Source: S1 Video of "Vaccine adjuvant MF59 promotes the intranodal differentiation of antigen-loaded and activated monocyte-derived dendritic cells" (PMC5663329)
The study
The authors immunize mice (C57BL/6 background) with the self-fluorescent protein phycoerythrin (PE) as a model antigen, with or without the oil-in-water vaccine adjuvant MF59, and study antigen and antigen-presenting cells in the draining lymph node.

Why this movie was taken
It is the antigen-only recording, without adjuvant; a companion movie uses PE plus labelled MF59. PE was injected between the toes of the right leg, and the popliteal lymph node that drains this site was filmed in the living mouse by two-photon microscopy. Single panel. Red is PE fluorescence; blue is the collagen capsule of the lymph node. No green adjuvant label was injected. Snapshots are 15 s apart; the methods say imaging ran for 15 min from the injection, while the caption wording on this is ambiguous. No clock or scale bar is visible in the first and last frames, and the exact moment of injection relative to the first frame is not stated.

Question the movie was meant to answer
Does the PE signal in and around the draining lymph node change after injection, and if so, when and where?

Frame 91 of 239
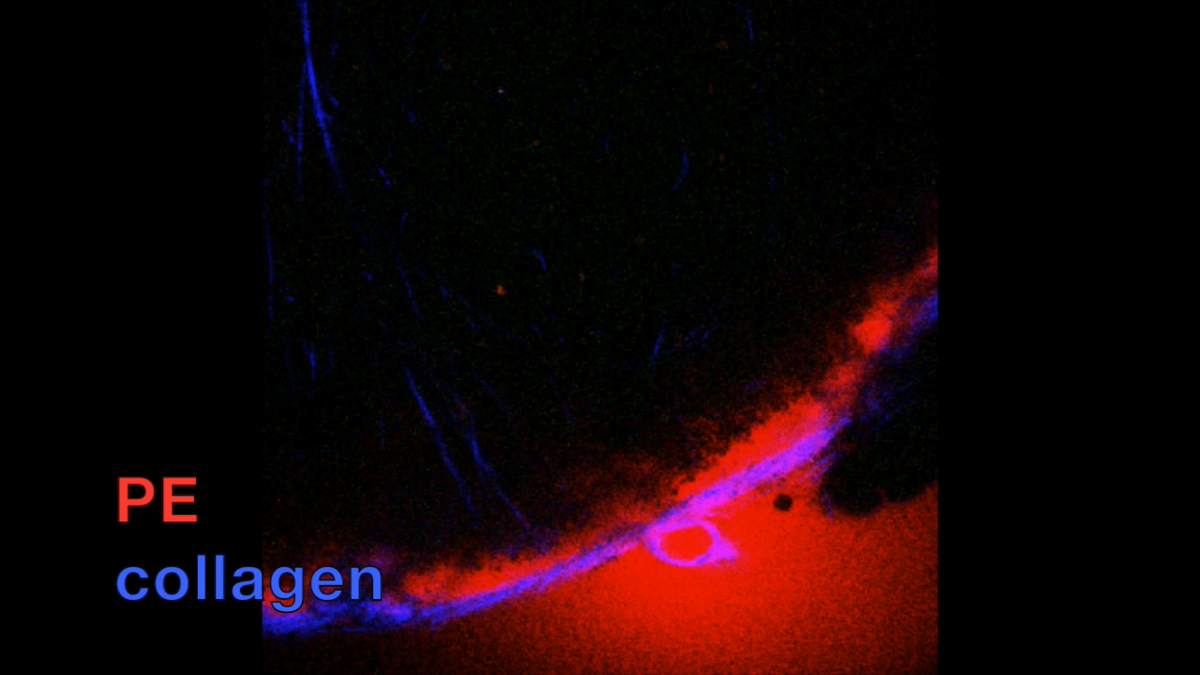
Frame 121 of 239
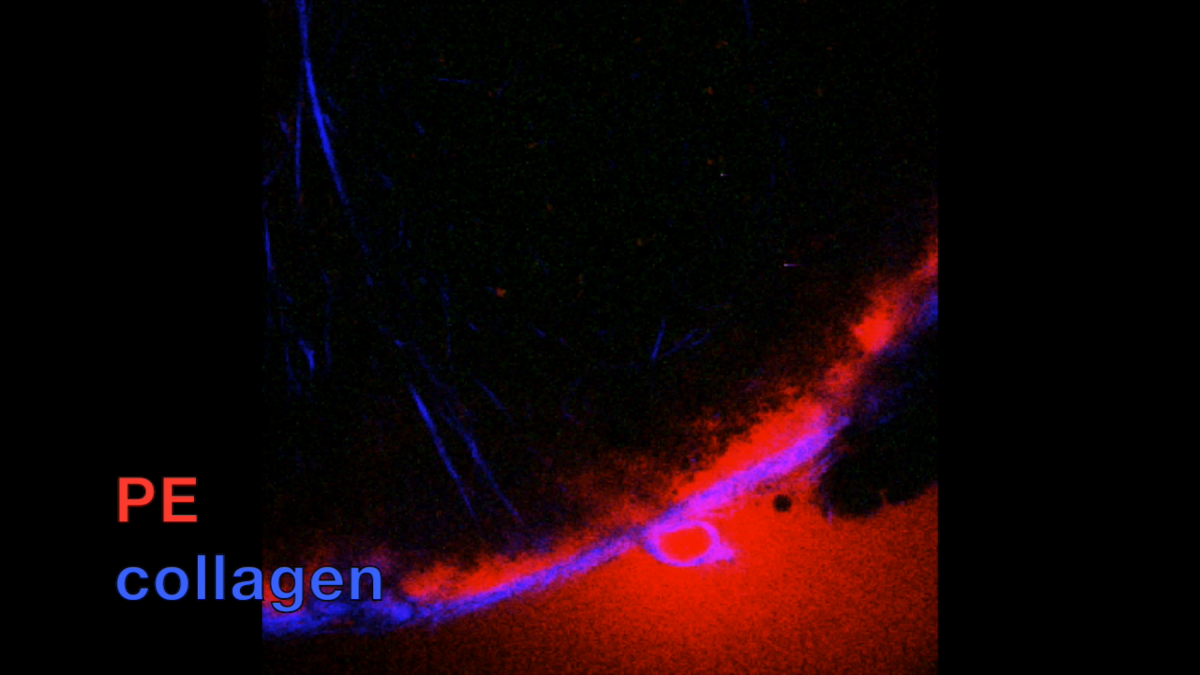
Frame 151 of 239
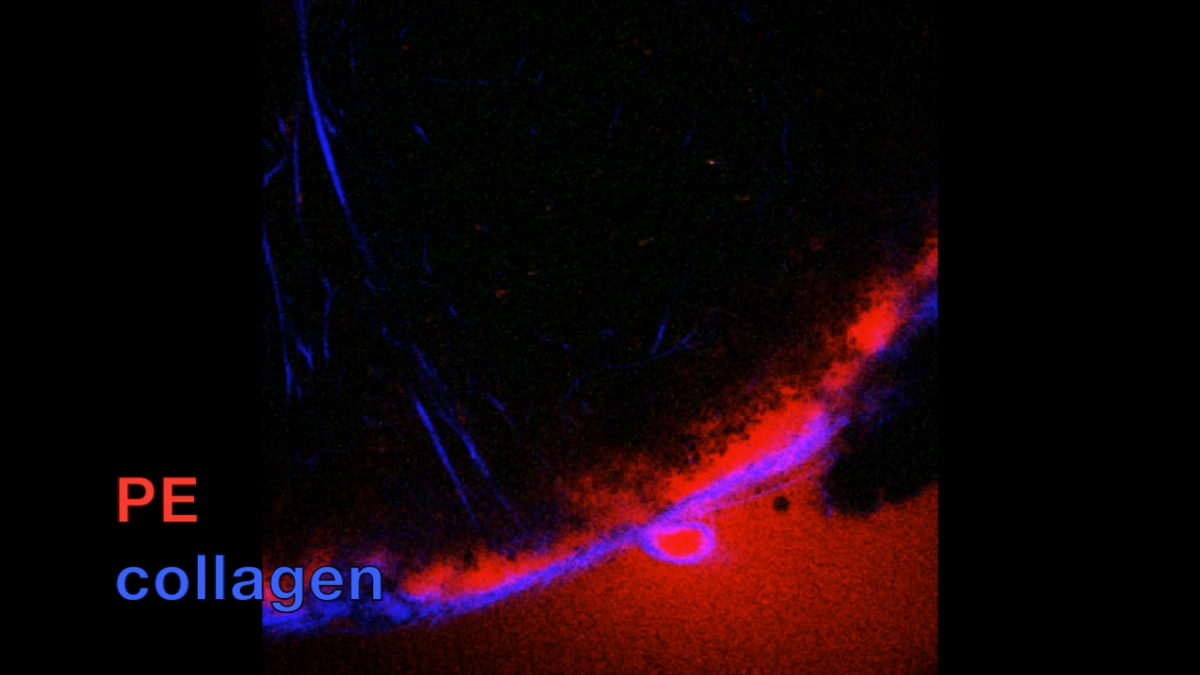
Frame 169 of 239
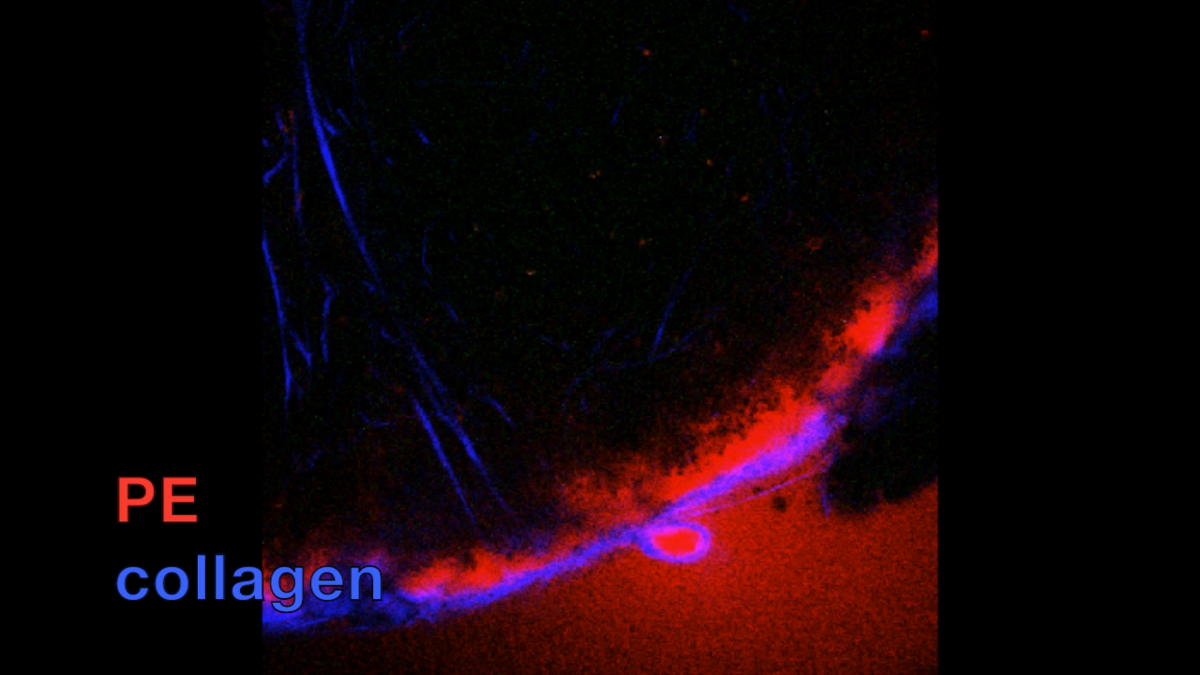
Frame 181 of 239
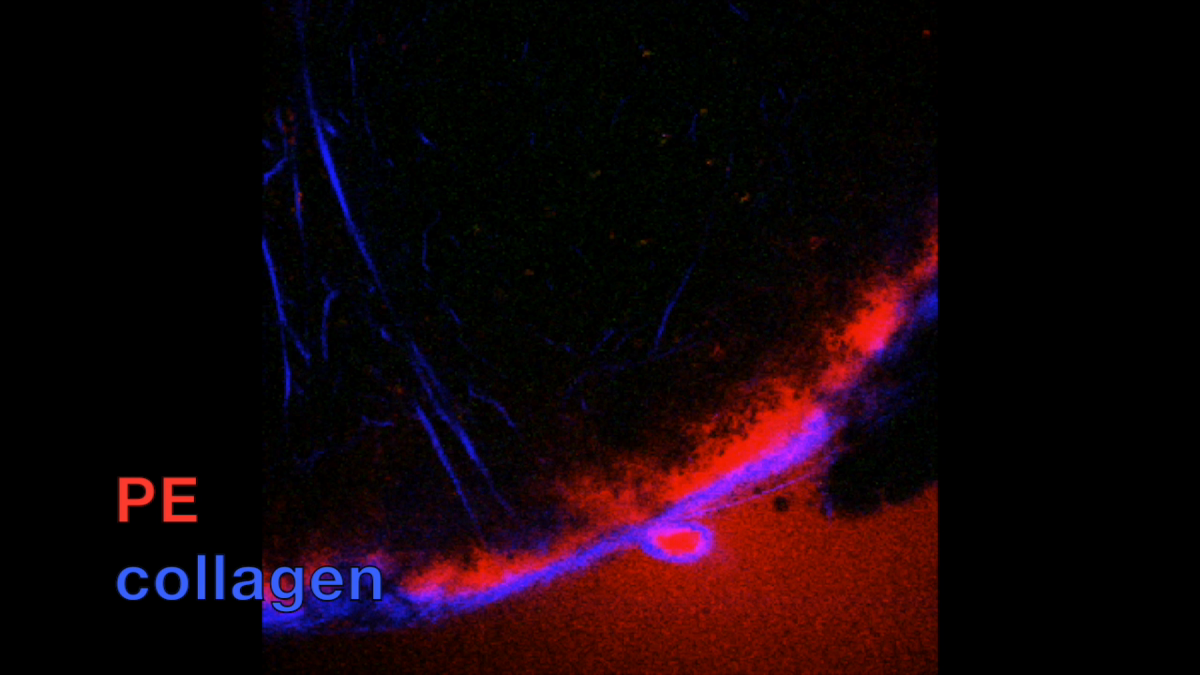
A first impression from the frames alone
A growing lace of PE surrounds cell-sized gaps that do not visibly fill in. Seen: the PE band is nearly solid with a few gaps at frame 16. From about frame 76 its inner side turns into a bright lace with many dark, cell-sized gaps, most distinct at frames 196 to 239. The gaps remain dark although PE surrounds them. Known: the sinus and its floor hold macrophages and lymphocytes, and the floor generally limits entry of large proteins. Inference: free PE percolates between cells at the floor or outermost cortex, most of which do not take it up visibly. Alternatively, cells moved into the sinus and displaced PE. Focal drift through a sloping floor could produce part of the change.

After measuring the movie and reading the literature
Injected protein outlines dark cells under node capsule
After a fluorescent protein reaches a mouse lymph node, the inner edge of its bright band shows a net around dark, cell-sized spots, but the movie also slides in depth, so it cannot tell whether the net truly grows.

When PE reaches the popliteal node it fills a bright band beneath the capsule, and later the inner edge of that band shows a net of fluorescence around dark spots. The net is real as an appearance: in a fixed box 5 of 7 tested snapshots, all from the ninth image on, hold more ringed gaps than a noise model produced, reaching 10-13 against a maximum of 2. The file has only 16 different images, and the rise begins near frame 106 rather than 76. The gaps stay darker than their surroundings over one or two images, although they brighten somewhat in absolute terms, and none was followed through the whole recording.

Whether the net grows is a separate matter, and here the decisive test went against me. I first thought the inner fringe brightened while the plane stood still. It did not stand still: collagen fibres deep in the node, which should not form in minutes, brighten in all 14 intervals, including all 9 that looked stable. Red gain is also larger at the five visible focal jumps. The growth can therefore be explained in large part, perhaps wholly, by the imaging plane sliding through a sloping fringe. Falling perinodal PE does exclude a simple gain change. Some true accumulation remains possible but unmeasured.

The simplest biology for the net is negative contrast: PE in fluid surrounds packed cells that show little PE. Their size, about 6 um in the companion movie with a scale bar (approximate), suits lymphocytes. No cell label, sinus-lining label or depth stack exists, so cell type, compartment and uptake are untested. Flow cytometry in the paper counts PE-positive antigen-presenting cells already at 15 min, so it cannot be said that cells in general exclude PE.

The one other live movie shows a similar net that becomes more extensive over tens of minutes. Its plane also moves, no adequate plane-matched pair was found, and the MF59 channel traces the same net. This favours an open sinus, or reflects bleed-through; it does not show passage across a barrier. The two 18-hour volumes cannot test it.

The source paper reports rapid arrival and sinus localisation but not the net (figures). Dark cells outlined by a footpad tracer in the live popliteal node are already published with Evans blue and 70 kDa dextran. What is left is a PE example of a known appearance, with growth unresolved. Interest is low.

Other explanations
1. Depth drift alone produces the growth. For: collagen similarity to snapshot 2 falls to 0.265; trabecular collagen rises in 14 of 14 intervals, capsule width 15 to 29 px, red gain tracks it at r=0.57. Against: the residual gain at zero collagen change is only +1.2 units per interval, weakly favouring some accumulation. About 45% for the growth; it does not explain away the lace.
2. Cells moved into the sinus and displaced PE. Against: lace appears where red was low before, and the 5-25 px band changes only 206 to 189. Sideways or depth shift weakens this test. About 7%.
3. Noise or compression makes the gaps. Against: null maximum 2 versus 10-13 from snapshot 12 on. The detector also finds 1-12 spots in the larger perinodal fluid box, so individual gaps may be false. Under 5%.
4. Gaps are cells holding undetected or quenched PE: not testable, about 3%.
5. Real phagocytes among the lace: S6b counts about 1.4 x 10^4 PE-positive antigen-presenting cells at 15 min with PE alone, so some cells do take PE up early; 'most do not' is unproved for this field.

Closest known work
PMC8341626 (opened; figures not viewed), nearest: live two-photon imaging of mouse popliteal node after footpad Evans blue or 70 kDa FITC-dextran; dye reaches the subcapsular sinus within minutes, percolates, and outlines unlabelled dark cells including follicular B cells. Same: organ, similar foot route, method, appearance. Differs: tracer is not PE (larger, about 240 kDa, established knowledge); conduits are named. Left as new: only that PE gives this appearance at the inner sinus fringe; no new mechanism is shown.
PMC4574315 (opened): NP-PE mainly in sinus-lining cells of inguinal node sections; PE called too large for conduits. No live lace.
PMC3459003 (opened), review: sinus shields against free diffusion above 70 kDa; reports of pores in the floor conflict.
PMC4358226 (opened): tumour-derived tdTomato taken up by sinus macrophages, days-scale. PMC9251010 (opened): FITC-dextran in sinuses; no live lace in passages read.

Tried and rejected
My earlier claim that red rises in plane-stable intervals is withdrawn: trabecular collagen rose in 9 of 9 of them, and from snapshot 6 to 9 both rose by similar fractions (collagen 3.9 of 15.6, red 19.8 of 73.8). A plane-matched early/late test in S2 failed: the oval-cavity focus measure found nothing, and the best early/late collagen match (11 and 30 min, gaps 33 and 82) was only 0.61 against 0.83-0.90 for neighbouring images in that period, so it is not a true match. Capsule coordinates also shift, by 6 px at two of three positions between snapshots 6 and 9. A looser gap detector (printed output missing) marked fluid speckle and was replaced. The registration table stopped after snapshot 7. The droplet focus check hit the wrong dark area. Individual gap motion was not tracked.

